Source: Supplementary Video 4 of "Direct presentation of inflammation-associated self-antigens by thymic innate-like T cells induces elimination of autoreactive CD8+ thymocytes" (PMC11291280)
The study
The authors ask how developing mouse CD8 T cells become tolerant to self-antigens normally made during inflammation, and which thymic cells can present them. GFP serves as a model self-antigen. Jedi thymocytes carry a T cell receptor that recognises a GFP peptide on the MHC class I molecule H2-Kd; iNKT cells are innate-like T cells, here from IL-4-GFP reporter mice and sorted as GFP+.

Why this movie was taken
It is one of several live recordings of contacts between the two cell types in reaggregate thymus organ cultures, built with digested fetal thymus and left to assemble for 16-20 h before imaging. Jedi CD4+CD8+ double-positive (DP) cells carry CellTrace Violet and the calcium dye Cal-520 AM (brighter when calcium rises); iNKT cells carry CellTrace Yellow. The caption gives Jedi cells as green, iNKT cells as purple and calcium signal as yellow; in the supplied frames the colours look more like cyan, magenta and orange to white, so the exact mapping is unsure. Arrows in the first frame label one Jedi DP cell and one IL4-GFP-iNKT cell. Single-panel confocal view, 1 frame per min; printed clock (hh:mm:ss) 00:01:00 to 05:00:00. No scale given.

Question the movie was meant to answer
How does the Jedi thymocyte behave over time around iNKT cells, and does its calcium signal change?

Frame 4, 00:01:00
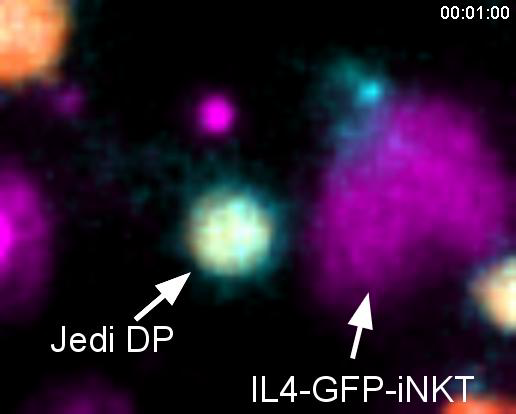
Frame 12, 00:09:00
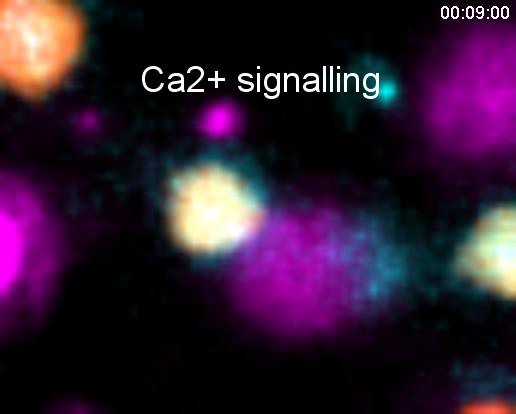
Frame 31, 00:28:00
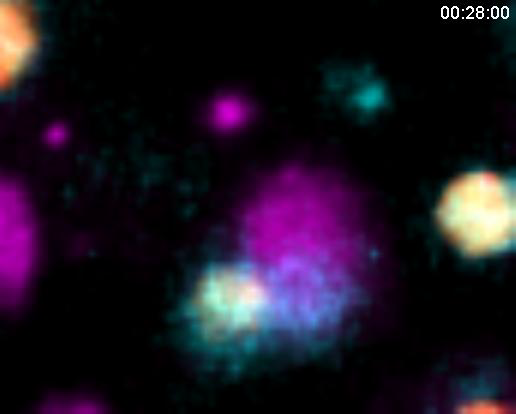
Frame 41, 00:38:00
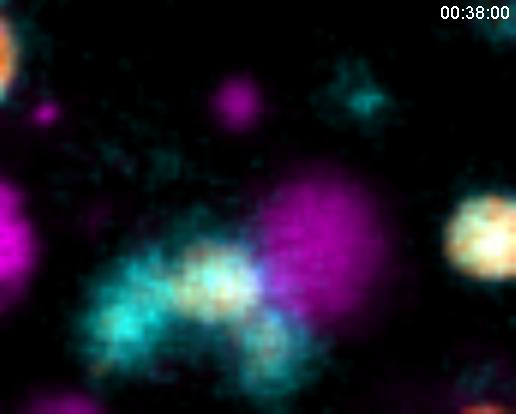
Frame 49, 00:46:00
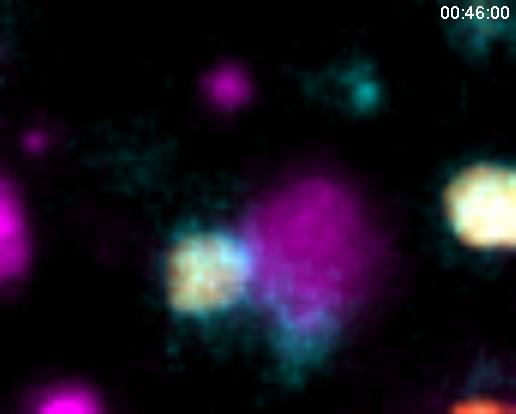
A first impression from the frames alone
The iNKT cell may be holding the thymocyte through its own receptor and CD1d. Seen: the cells stay together from 28 to about 50 min with the thymocyte's calcium balance near its precontact level, so adhesion does not track Jedi calcium. Established: double-positive thymocytes display CD1d and SLAM-family receptors, which iNKT cells recognise during their own selection. Inference: recognition may run both ways, with the iNKT receptor reading CD1d on the Jedi cell and keeping it close enough for occasional GFP peptide recognition. The notes considered only integrins and weak Jedi signalling. The iNKT cell carries no calcium dye, so its response is invisible here.

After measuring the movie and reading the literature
Thymocyte stays attached while its calcium is quiet
In one recorded pair, a developing T cell stays beside an iNKT cell for 23 consecutive minutes while its calcium signal is near its pre-contact level, but nothing here tests what holds it, and the paper's iNKT cells without the antigen usually let go within minutes.

No test of what holds these cells together could be run: the movie has no iNKT calcium dye, and I found no CD1d, SLAM, LFA-1 or H2-Kd perturbation of contact in the paper.

What is seen, in one pair: the Jedi thymocyte reaches an iNKT cell at frame 9, fluxes over frames 12-29, and is still against it in 23 of 23 frames from 31 to 53, with calcium near its precontact level. Because bright pixels clip, I repeated the measure on unclipped pixels: orange/cyan 1.07 before contact, 1.30 during signalling, 1.04 in the window, 1.59 and 1.46 in the bursts at 54-57 and 70-73. No window frame exceeds the precontact range by that measure; six do slightly in the whole cell. The quiet period is thus a pause between bursts. A steady neighbour argues against bleaching. Focus changes, a projected image and a quick shift of the cell at frames 29-31 remain caveats. A quiet hold this long was in 0 of 3 other movies; Video 3 touches its precontact range in only 4 or 5 of 33 contact frames.

Does the iNKT cell hold the thymocyte through CD1d? The available control speaks against the simple form. WT iNKT cells have the invariant receptor too and meet the same Jedi cells, yet most of their 90 contacts last under about 10 minutes, while the 35 contacts with calcium flux average about 35 (Fig. 6g). In Video 2 the pair touches for four frames, parts, and re-touches once. CD1d may be engaged, but is not sufficient for a usual long hold.

The ordinary reading is adhesion begun by peptide recognition that outlasts each burst: some single-cell traces spike and fall back (ED Fig. 6g), and thymocytes given a deleting peptide stay slow for hours (PMC3660248). This too is inferred. Length and flux are only correlated, the traces do not say whether cells were still attached, and contacts without flux are longer with IL-4-GFP than WT iNKT cells. That last difference, and rare long contacts without flux in both groups, leave room for another factor; sorting by GFP and by CD1d tetramer confounds it.

Nearest known work is the source paper itself. NKT maturation needs CD1d+ cortical thymocytes (PMC7221135), so engagement is plausible. What remains new is one pair's quiet stretch. My searches found no dwell-time study of CD1d in iNKT-thymocyte contacts, in open abstracts only. The observation is real and ordinary; the mechanism is untested.

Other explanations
1. iNKT receptor reading CD1d (with SLAM receptors) on the Jedi cell materially prolongs this contact (about 10%). For: post-selection NKT precursors need CD1d+ cortical thymocytes to mature (PMC7221135); IL-4-GFP contacts without flux exceed WT ones (Fig. 6g, P<0.01), and the GFP+ sort differs from the total WT iNKT sort. Against: WT iNKT cells carry the invariant receptor and meet the same Jedi cells, yet most of 90 contacts are short, so CD1d is not sufficient for a usual long hold; 1 of 90 WT contacts did reach about 73 min and 1 of 44 non-fluxing IL-4-GFP contacts about 95 min (read by eye), so rare long holds without Jedi flux exist, of unknown cause. The CD1d-tetramer sort may have perturbed the receptor, which confounds either reading.
2. Continuous weak Jedi signalling below the display's resolution (about 15%). For: 6 of 23 window frames slightly exceed precontact in the core, coarse sampling. Against: 0 of 23 in unclipped pixels.
3. Crowding, low motility or projection overlap (about 10%). For: a second CTV+ object sits on the same iNKT cell; projection. Against: the Jedi cell keeps shifting about the iNKT edge.
4. Cell swap at frames 29-31 (about 5%). Against: intermediate position at frame 30.

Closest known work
PMC11291280 (opened, source): the nearest. Same cells and assay; plots contact length by flux and intermittent single-cell calcium. Left as new: only that in one pair the attachment persists for 23 frames of quiet mean calcium between bursts.
PMC7221135 (opened, passages): CD1d on cortical thymocytes is needed for continued NKT1 maturation and continuous interaction is suggested; no imaging or dwell time, and NK1.1-negative precursors.
PMC3660248 (opened, passages): negative-selecting thymocytes flux calcium, arrest and stay slow for hours; no iNKT cells.
PMC6525199 (opened, passages): SP thymocyte contacts with mTECs or DCs in tolerance have mean lifetimes of about 13-50 min, with calcium imaging; different presenting cells.
PMC3091886, PMC4005954, PMC4892526, PMC8052364, PMC10853287 (abstracts only): CD1d or SLAM signalling in NKT selection, or iNKT motility in tumours; no iNKT-thymocyte dwell measurement in the abstracts.

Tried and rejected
Global bleaching or gain step: rejected, neighbour cell steady. Repeated frames: only opening frames 1-2 identical. Clipping as the cause of the low window: rejected, the quiet period remains in unclipped pixels; clipping does compress the peaks and the precontact whole-core value. Magenta overlap as the cause of the bursts: weak correlation, but bursts at 54-57 and 70-73 persist in the half facing away (1.34 and 1.50); frames 12-29 less clearly (1.22 against 1.13). The earlier p = 0.81 for window versus precontact is dropped as evidence, since frames of one cell are not independent and the whole-core ratio is compressed. The dim second CTV+ object was not used as a calcium-negative control: it may lack dye, be out of focus or merge with the bright cell's rim. Tracking past frame 75 was not used, for identity. Automated picks of title text and 'out of view' frames in Videos 1-3 were ignored.

